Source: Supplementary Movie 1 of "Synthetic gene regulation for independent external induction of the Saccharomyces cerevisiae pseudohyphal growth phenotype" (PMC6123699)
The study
The authors build synthetic gene circuits in laboratory budding yeast (Saccharomyces cerevisiae) so that added chemicals switch on two regulators of pseudohyphal (filamentous) growth, PHD1(S92F) and FLO8, in rich medium. They also test how genes that control bud-site selection affect the growth of these cells.

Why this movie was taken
It films the haploid strain YGPH002-bud8KO, which carries the galactose-dependent circuit (IPTG induces PHD1(S92F), ATc induces FLO8), lacks BUD4, and has BUD8, a bud-site selection gene, deleted. A companion movie shows the BUD9 deletion. Cells sit on a 1.2% agarose pad made with synthetic complete galactose medium plus 400 ng/ml ATc and 1 mM IPTG, so both genes are induced. Single-panel brightfield with a phase-contrast filter, 20x objective, no fluorescent marker; one image every 10 min for 18 h (109 frames). No clock or scale bar is seen in the first and last frames. The broad, blurred light and dark bands are not identified by the paper.

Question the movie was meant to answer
How do cell shape, budding and the overall form of the colony develop over time in induced haploid cells without BUD8?

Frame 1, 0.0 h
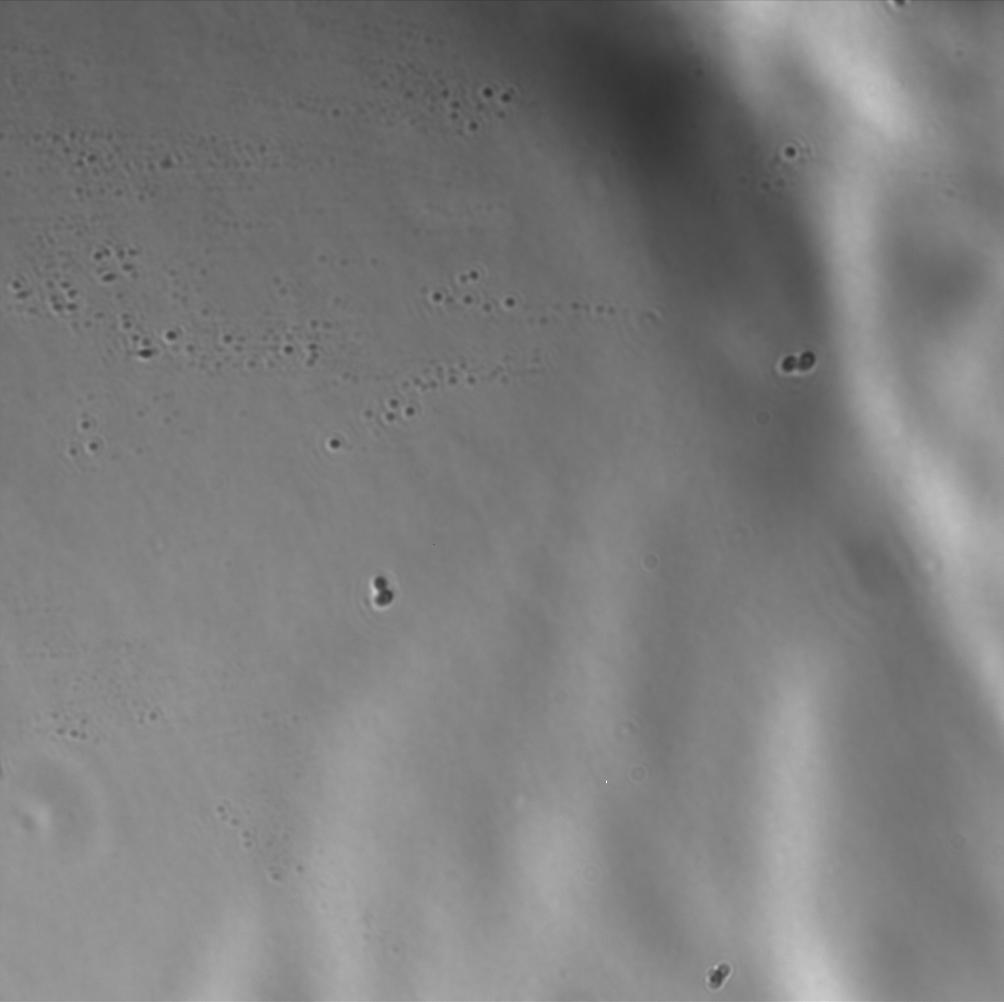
The founders here are two small groups of haploid budding yeast, just starting on medium that induces filamentous growth. Each is a compact doublet of rounded lobes, one smaller than the other: either a mother with a large bud or two cells that have not separated; one image cannot tell which. Neither is elongated and there are no chains, so the filamentous program has not yet visibly reshaped them. A third doublet-like object near the lower edge is probably dirt on the optics, because it appears identically in the companion movie of other cells.

A yeast cell grows by directing secretion to one cortical site, where a Cdc42-organised patch builds the bud. Landmark proteins choose that site. From other work, haploids normally bud axially, next to the last division site, and this needs Bud4. Without Bud4, the bipolar landmarks can guide budding: Bud8 marks the pole opposite the birth site, Bud9 the birth pole. Here Bud8 is missing too, so daughters should bud mostly back toward their mothers; in diploids lacking Bud8, almost all daughters bud beside the birth scar [PMC3577668].

Galactose, IPTG and ATc should drive PHD1(S92F) and FLO8. Phd1 promotes elongated, pseudohyphal growth, and Flo8 activates the adhesin gene FLO11, which helps cells stay attached. Pseudohyphae normally extend by budding at the distal pole, so the test is whether cells can still elongate and adhere without Bud8, and whether the colony then spreads as filaments or stays a compact cluster. The many tiny dots are much smaller than these cells and are probably not yeast.

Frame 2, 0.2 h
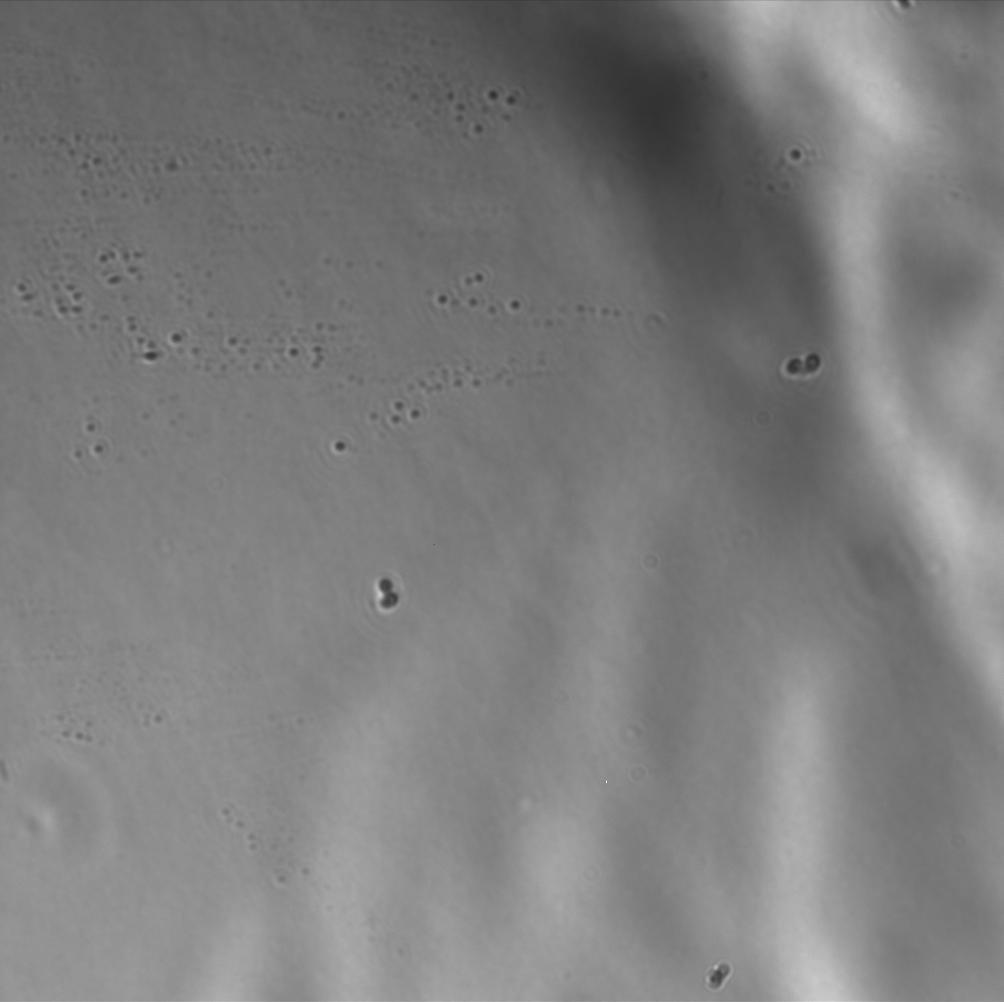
The two founder doublets have not visibly budded or separated in these ten minutes. Each keeps two rounded lobes, the smaller about 70% of the larger in outline area, and the small common displacement of the cells and tiny dots is pad or stage drift rather than cell movement.

That is expected, because in other work budding yeast on galactose usually need two hours or more per division, so ten minutes is a small part of one cycle. Any response to the inducers would also be slow to show: PHD1(S92F) and FLO8 must be transcribed and translated, their target genes must then change, and only buds growing under that altered program would come out longer. The cells are therefore probably still relying on the shape they had before plating. The lack of elongation says nothing yet about Bud8, and whether each doublet is a mother with its bud or two attached cells remains open.

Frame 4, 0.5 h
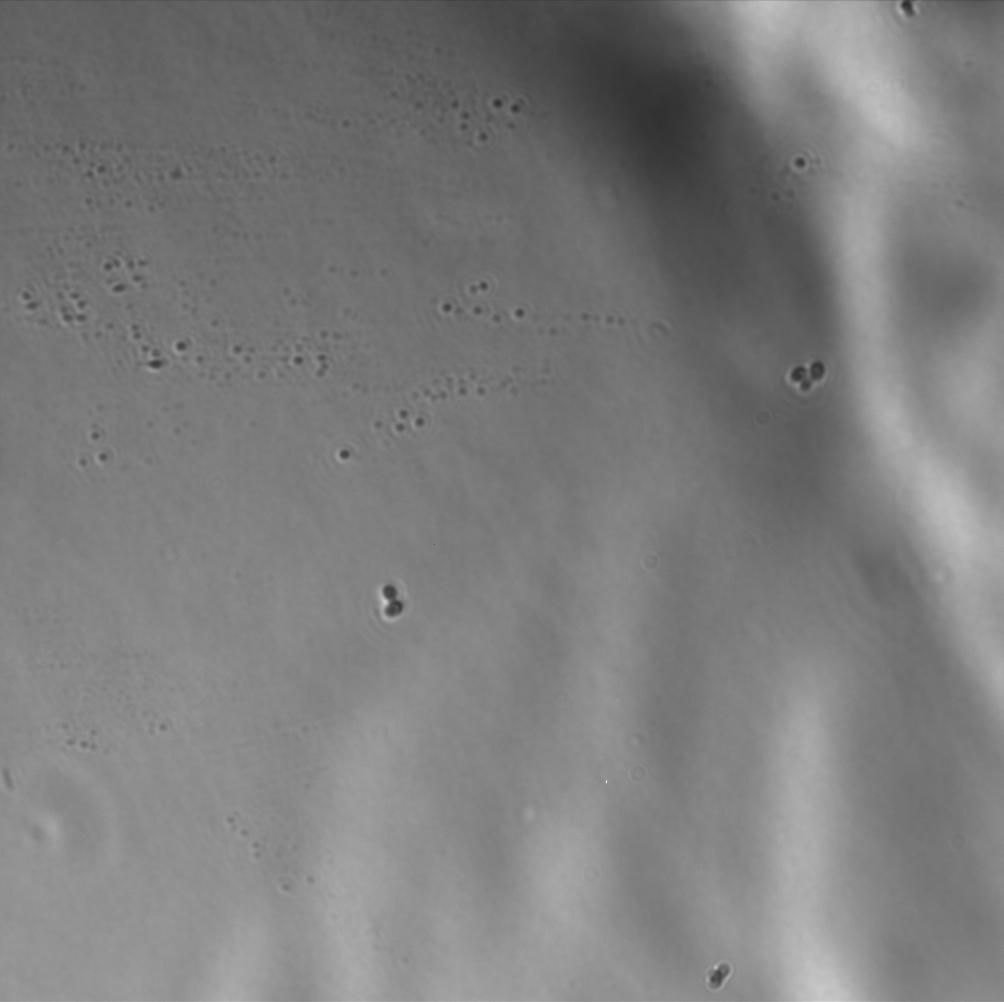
One founder has begun a new cell cycle: the doublet beside the broad bright band puts out a bud, faint at 0.3 h and a distinct small round lobe by 0.5 h. Growth over two successive frames makes a cell simply tilting into view less likely. Because a cell does not normally start a new bud until its previous one is complete, this doublet was probably two attached cells rather than a mother with an unfinished bud.

The bud emerges beside the junction between the two cells, and its parent could be either one. A bud so close to the neighbour is what is expected when Bud8 cannot mark the far pole and Bud9 or another proximal cue guides Cdc42, but one event cannot separate this from axial-like or random choice. The parent had probably passed Start before the inducers could act, so the bud's roundness says little about PHD1(S92F) or FLO8. The central doublet shows no new bud, but its smaller lobe has swollen by about a fifth in outline since 0.0 h, as would a small newborn cell growing toward Start or an attached bud still enlarging.

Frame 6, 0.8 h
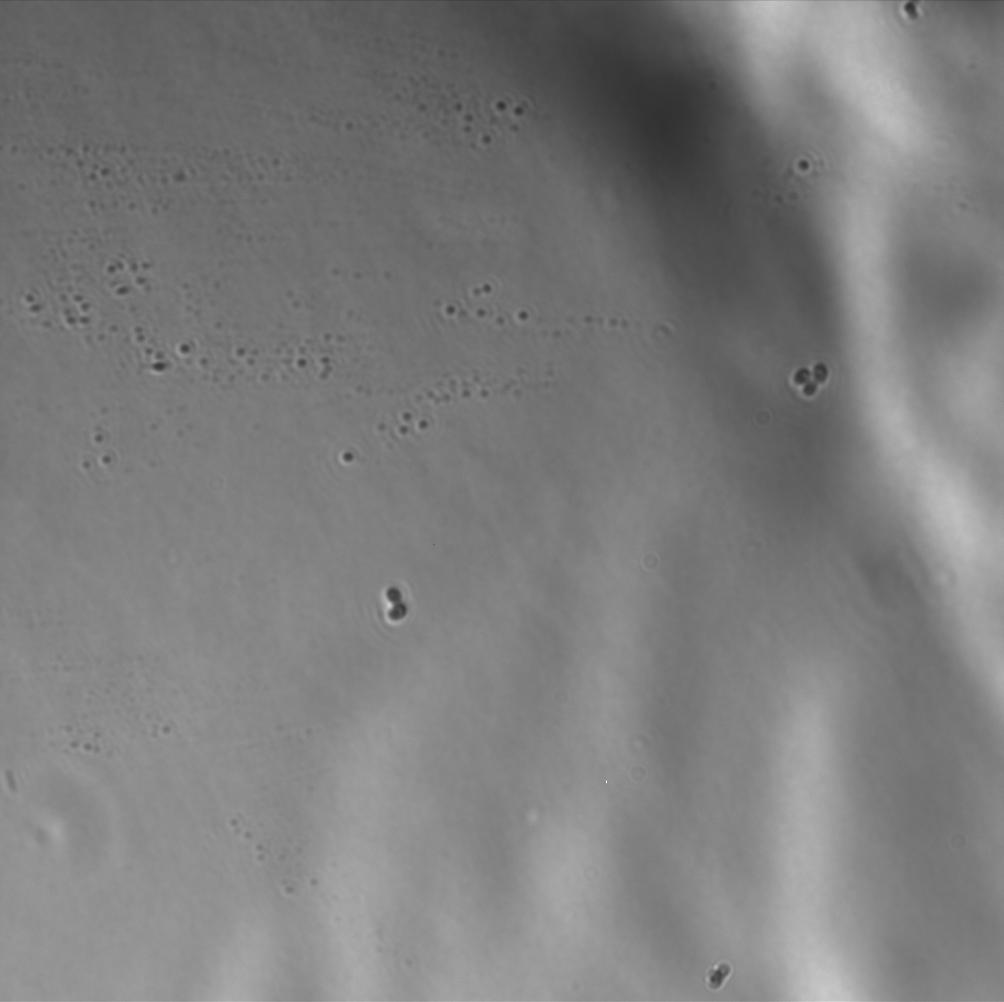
The new bud beside the bright band keeps growing while the two cells it touches stay about the same size, as expected when secretion is directed into the bud rather than the parent's own surface. It was a small lobe at 0.5 h and roughly doubles in outline by 0.8 h, reaching about two thirds of the smaller neighbour. This continued growth strengthens the case for a true bud.

The bud remains round. In other work, a bud first grows at its tip, then Clb-Cdk1 activity spreads growth over its whole surface; filamentous cells prolong the tip phase and make long buds. Here that phase has probably not been extended, which fits a cycle begun before PHD1(S92F) and FLO8 could act. The bud is still nestled near the junction, so its parent remains uncertain, and nothing shows whether it has divided.

The central doublet has no new bud, and its smaller lobe swells only a little more, so the founders are not cycling in step.

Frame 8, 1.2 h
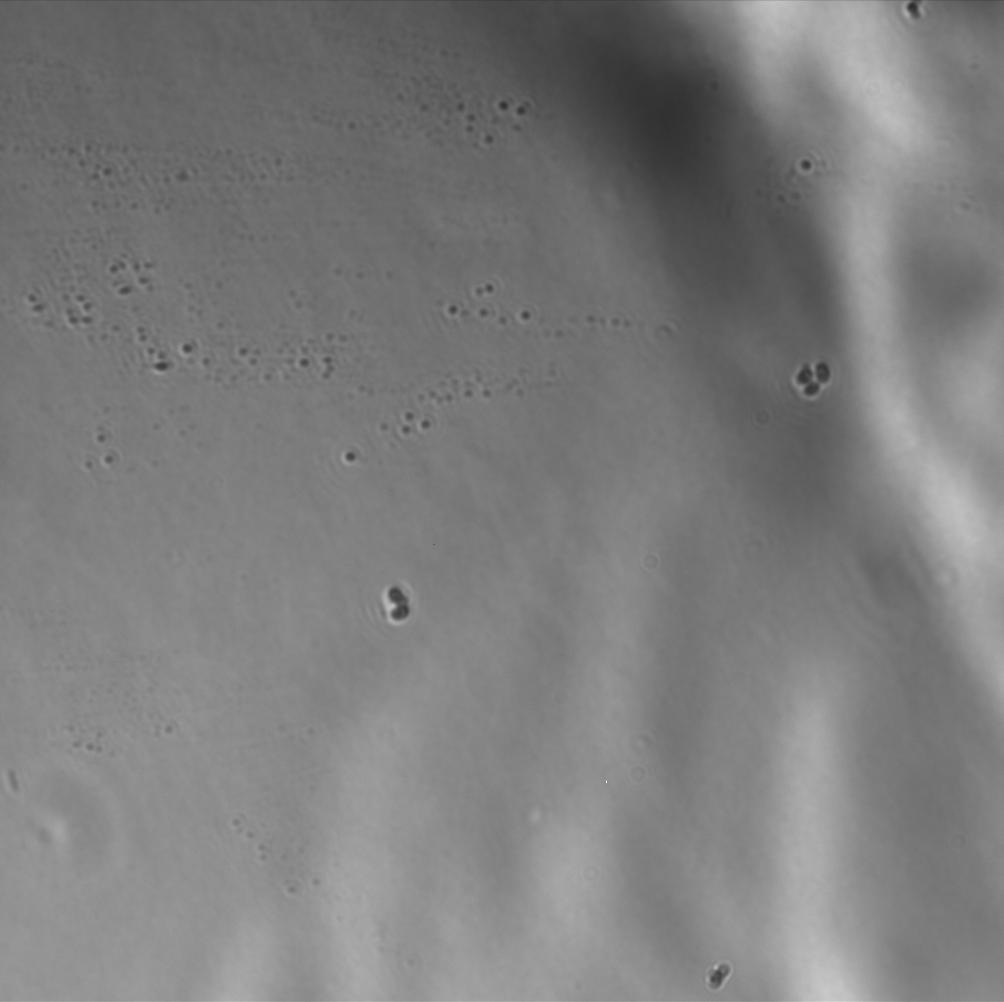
Both groups are starting further buds at the end of these twenty minutes. Beside the bright band, the smaller founder cell shows the first small bump of a new bud by 1.2 h, on the side away from the first bud. Because a cell does not normally rebud while its own bud is unfinished, the larger neighbour is now the likelier parent of that first bud. In the central doublet, the smaller cell, which had been swelling, begins a bud beside its junction with the other cell. That makes this doublet two cells rather than a mother with an unfinished bud, and the site is again close to the neighbour, as a proximal cue without Bud8 would predict.

The first bud beside the band is about a fifth larger than at 0.8 h, still only about two thirds of the smaller neighbour, and now slightly oval. This modest shape is not filamentous elongation, and a small tilt or focus change could contribute to it.

All lobes in each group remain touching, but this is not yet evidence for Flo11: a bud stays joined until its septum is digested, and sister cells often remain together for a while on a pad.

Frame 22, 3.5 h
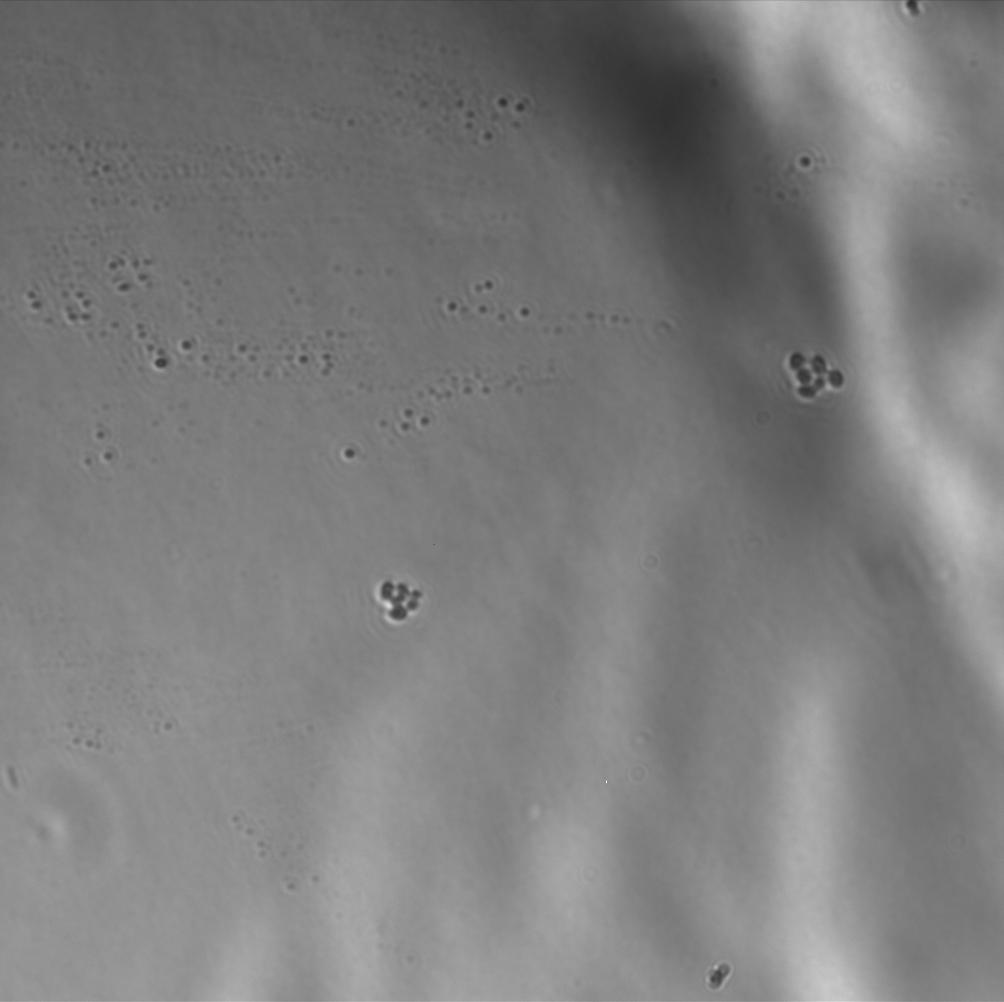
Both founder groups are now cycling repeatedly and building compact clusters. In the group beside the bright band, the bud begun at 1.2 h is joined by one on the other founder cell at 1.5 h; both swell toward the size of their neighbours, and a further small lobe appears inward of them from about 2.7 h, giving about six or seven. The central group's third lobe is distinct from 1.3 h and reaches nearly full size by 2.3 h, then two more buds emerge side by side after 3.0 h, also giving about six. Some of these may be unseparated buds. This roughly fits a two-hour cycle on galactose.

The new cells are round to oval, with no filamentous elongation, although these buds grew well after induction began. PHD1(S92F) and FLO8 may not yet have built up enough to prolong tip growth. The two founder cells beside the band both place these buds on outward sides, not at their shared contact, so budding is not strictly beside a neighbour; without known birth poles this does not show distal budding. Later buds fill gaps. The clusters stay packed, as expected from mostly proximal budding, though slow septum separation or Flo11 adhesion could also contribute.

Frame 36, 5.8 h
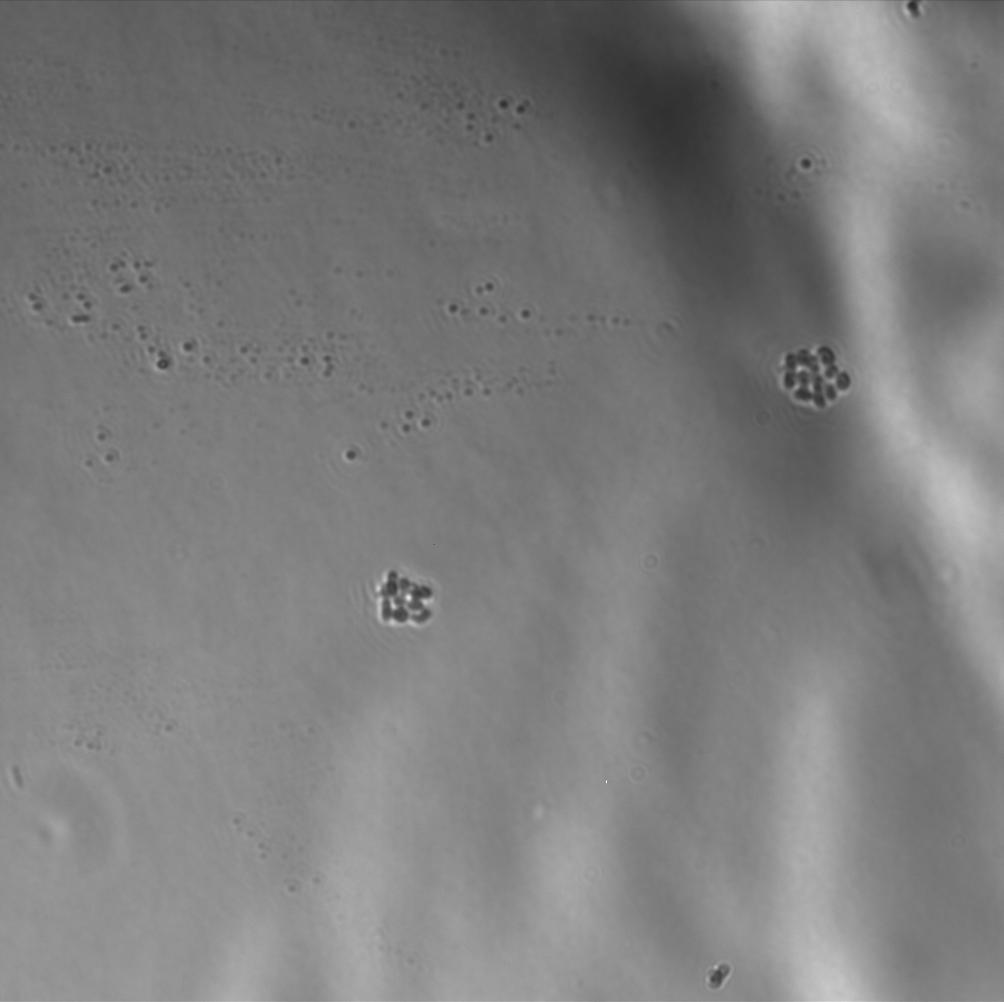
Both active clusters go through roughly one more round of budding, about doubling in lobe number. The group beside the bright band rises from six or seven to about fifteen lobes, adding them from about 3.7 h onward, first in the gaps between cells. The central cluster first enlarges the small buds it already had and adds one at its side near 4.0 h, then adds most new lobes after 5.0 h, reaching about twelve. These counts include unseparated buds. A doubling in a little over two hours suggests that the induced circuit is not stopping the cycle.

Several cells, especially at the rim of the group beside the bright band, are now distinctly oval, possibly an early effect of PHD1(S92F) prolonging tip growth, but ordinary haploid buds can also be oval. No long cells or chains extend outward. New buds instead fill gaps and widen both clusters on several sides, consistent with budding near mothers without Bud8, although many bud sites cannot be traced. Adhesion may help keep the cells packed.

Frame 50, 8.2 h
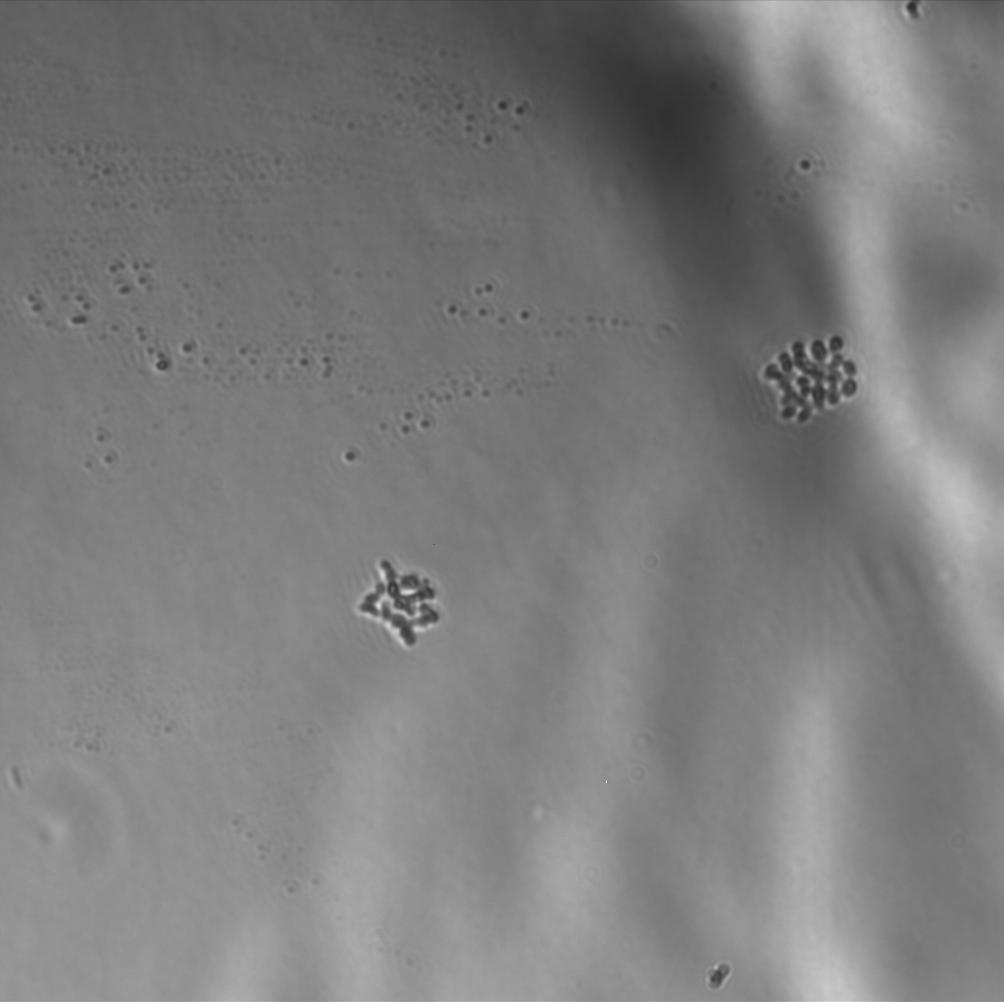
The two active clusters complete nearly one more round of budding but now differ in form. The central cluster turns from a compact block into an irregular star. A side bud stands out from about 6.3 h, a second narrow arm grows on another side from about 7.2 h, and a third lengthens from 7.5 h out of a small lobe already sitting on the outer end of an oval cell. By 8.2 h short arms extend in several directions. Their cells look narrower and more tightly joined, probably an early filamentous response in which PHD1(S92F) prolongs tip growth and Flo8-driven adhesion or slow septum digestion keeps cells attached.

The group beside the bright band reaches roughly 25 lobes. Rim buds appearing from about 6.7 h swell into oval, not long, cells, leaving a scalloped but compact edge. Because the strain is the same, uneven circuit expression or local pad conditions may explain the difference.

The arms show that losing Bud8 does not prevent outward growth. The third arm could be one bud resuming tip growth or a new bud on the lobe's outer end, so distal budding remains unproven.

